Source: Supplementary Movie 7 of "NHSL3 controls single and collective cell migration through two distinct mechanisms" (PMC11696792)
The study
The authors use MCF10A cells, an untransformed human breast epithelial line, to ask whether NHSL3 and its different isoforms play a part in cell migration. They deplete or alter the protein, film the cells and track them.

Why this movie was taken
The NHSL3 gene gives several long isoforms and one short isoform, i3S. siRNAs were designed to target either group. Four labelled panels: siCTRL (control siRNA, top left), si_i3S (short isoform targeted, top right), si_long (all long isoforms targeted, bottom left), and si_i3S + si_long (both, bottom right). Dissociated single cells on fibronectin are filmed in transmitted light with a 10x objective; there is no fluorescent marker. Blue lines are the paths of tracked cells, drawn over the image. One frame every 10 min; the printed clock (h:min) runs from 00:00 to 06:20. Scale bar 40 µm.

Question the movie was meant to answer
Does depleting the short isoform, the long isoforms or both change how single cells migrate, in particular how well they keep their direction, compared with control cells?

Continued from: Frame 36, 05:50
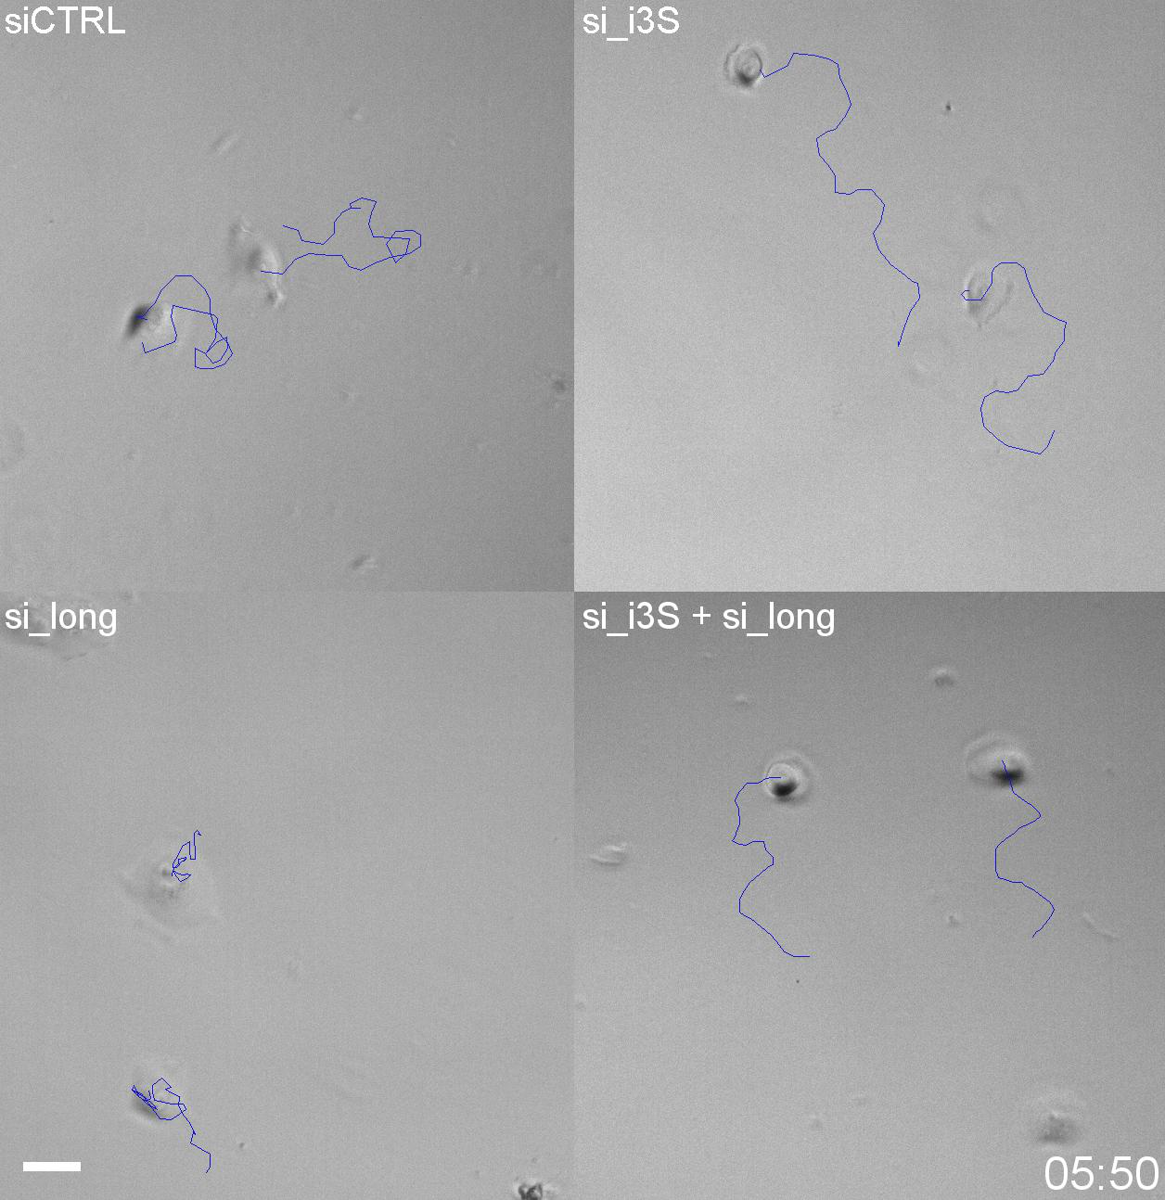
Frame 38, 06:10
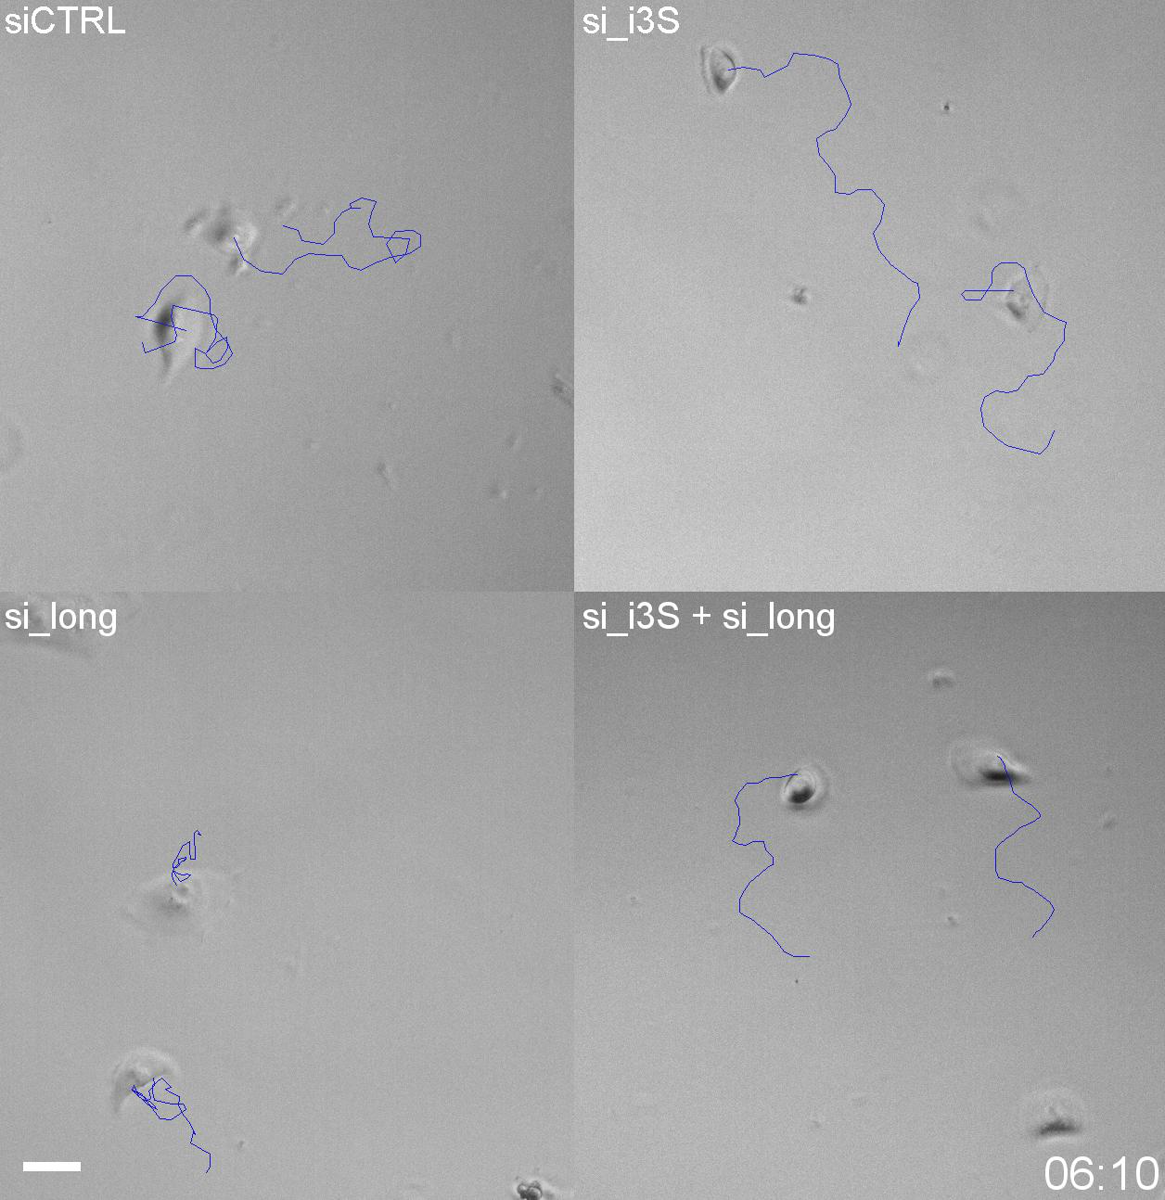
Several cells repolarise within 20 min, most clearly by reversing. The lower control cell's dense body stretches into a ridge by 06:00 with a thin lamella opposite its last heading, then crosses its own path for about 25-30 µm, so its collapse at 05:50 probably marked the loss of the old front. The lower i3S-targeted cell does likewise: the tiny hook I called a stall was the start of a nearly straight return of about 30 µm.

The upper control cell turns sharply, about 30 µm, with ragged margins, weakening the steady direction I saw at 05:50. The upper i3S-targeted cell's rounding was transient; it elongates broadside behind a rim and keeps its heading, about 25 µm.

The flat si_long cell shifts roughly 10 µm toward its earlier lamella, then spreads sideways, so traction there is weak rather than absent. Its companion fans a crescent front away from its tangle.

The left double-targeted cell creeps on about 13 µm, while its neighbour lengthens broadside and nearly stalls despite its rim.

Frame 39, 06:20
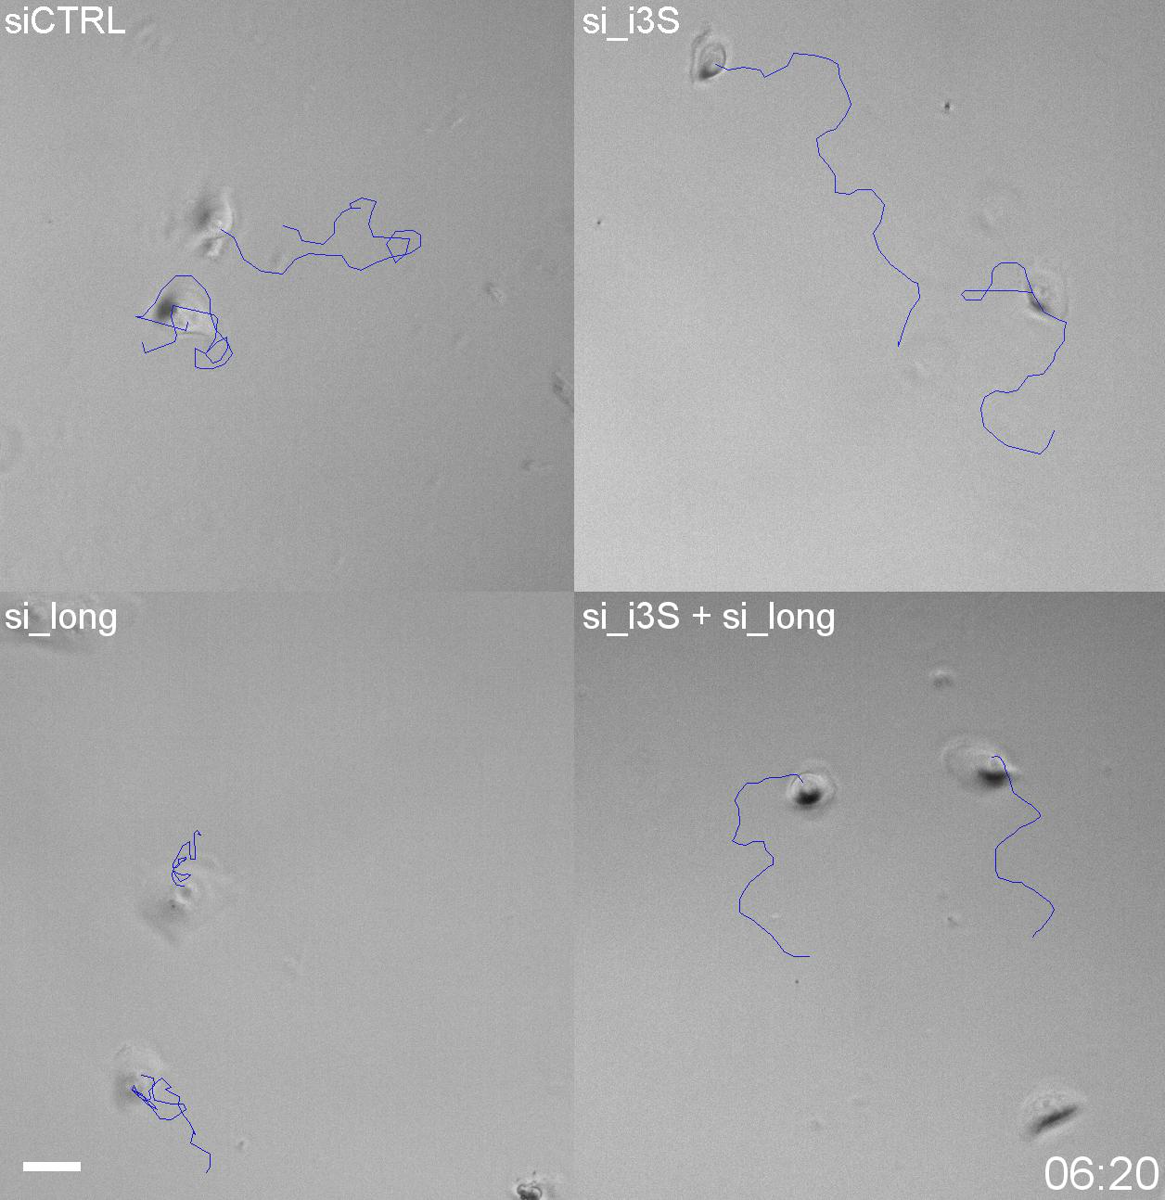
The lower control cell resolves its ridge in the last 10 min: the long tail draws into a compact dense body and a broad lamella fans out opposite, while the path turns only about 5 µm, probably rear contraction before the next move. The upper control cell veers about 10 µm, still ragged. The lower i3S-targeted cell continues its straight return, about 12 µm, back across its earlier path; its companion keeps its heading, about 8 µm.

The flat si_long cell narrows with little travel; its companion loses its crescent and edges less than 10 µm. The right double-targeted cell shortens its body and turns toward its rim, while the left creeps on.

Over the whole film, both double-targeted cells end about 125 µm from their starts and the i3S-targeted cells about 230 and 100 µm. Controls end only 35-45 µm away after looping, and si_long cells about 40 and 80 µm. Within single hours the split is cleaner: distance gained over path crawled averages about 0.8 in both i3S-targeted cells and nearly 0.9 in both double-targeted cells, against 0.55-0.6 in controls and about 0.5 in si_long cells. That fits straighter migration when i3S is targeted, as if it normally limits persistence, but two cells per condition cannot establish it.

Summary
Single MCF10A cells on fibronectin crawl by choosing one front, probably driven by branched actin, and pulling the rear in after it, probably by myosin contraction and adhesion release. Without neighbours, direction lasts only while that front survives. Cells were attached at 00:00 and moving by 00:10. Until about 01:30, pauses and turns occurred in every condition.

From about 02:10 the control cells repeatedly lost and rebuilt fronts, looping until about 04:10. The upper then made a directed run (about 04:20-05:50) and the lower returned over old ground. The upper i3S-targeted cell kept one general heading until about 04:40, then bent but kept going. The lower made wide arcs, then reversed after 05:50. The flat si_long cell kept remodelling its margin with little travel, while its companion moved outward early, then tangled its path after 02:30. Both double-targeted cells crept steadily, with wide bends. Within the control and double-targeted panels the cells stay dark on much the same side whatever their heading, so fronts and rears are best judged from outlines and paths.

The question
The movie answers it partly. At 06:20 the i3S-targeted cells lie about 230 and 100 µm from their starts and the double-targeted cells about 125 µm, against 35-45 µm for controls and 40 and 80 µm for si_long cells. There is no separation at 01:20, when controls have gone as far as any cell (about 57 µm), and it is clear by 04:40. Straightness within single hours divides the cells the same way, and both cells in each condition agree: about 0.8 with i3S targeted, nearly 0.9 with both, 0.55-0.6 in controls and about 0.5 in si_long cells. Targeting i3S, alone or with the long isoforms, therefore goes with better-kept direction; targeting the long isoforms alone brings no evident gain. This fits i3S normally limiting persistence. The authors' other example tracks agree: whole-NHSL3 depletion (Movie 1) and knockout (Movie 2) cells turn more smoothly than their controls, and in Movie 9 knockout cells given i3S turn often, whereas those given the R135D mutant stay smooth. But there are two tracked cells per condition, depletion is not shown, the lower i3S-targeted cell reverses, and a control runs fairly straight from about 04:20 to 05:50.

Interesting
1. Direction and speed may be separable. The upper control and upper i3S-targeted cells crawled about 405 and 370 µm, yet ended about 42 and 230 µm away; the double-targeted cells crawled only about 190-230 µm. NHSL3 may act on front stability more than motility. Slowing by double targeting is doubtful, since the NHSL3-depleted cells in Movie 1 crawl about as far as their controls. Loss of the relative NHSL1 likewise raises persistence in MCF10A (PMC10272187), and in B16-F1 cells raises persistence and speed (PMC8478917). Low to moderate confidence; test with many tracks, speed and directional autocorrelation, and siRNA-resistant i3S rescue.

2. A new front often seems to precede body movement by about 10 min (double-targeted cell, 01:10-01:20; upper control, 02:00-02:10), but can fail (lower control, 02:30). In the control, i3S-targeted and double-targeted cells the outline usually bulges toward the side of travel, but frames 10 min apart cannot settle which moves first. Rear release may decide whether a front wins. Low confidence in the order and the cause; test with faster imaging of actin, myosin and paxillin, and mild ROCK inhibition.

3. The flat si_long cell protrudes throughout but gains little ground, and its outline does not bulge toward its next step. Its protrusions may compete, or its adhesions may fail to convert them into traction. Its mobile companion makes a knockdown effect doubtful. Low confidence; test with traction force microscopy and Rac activity imaging across many cells, including equally spread controls.

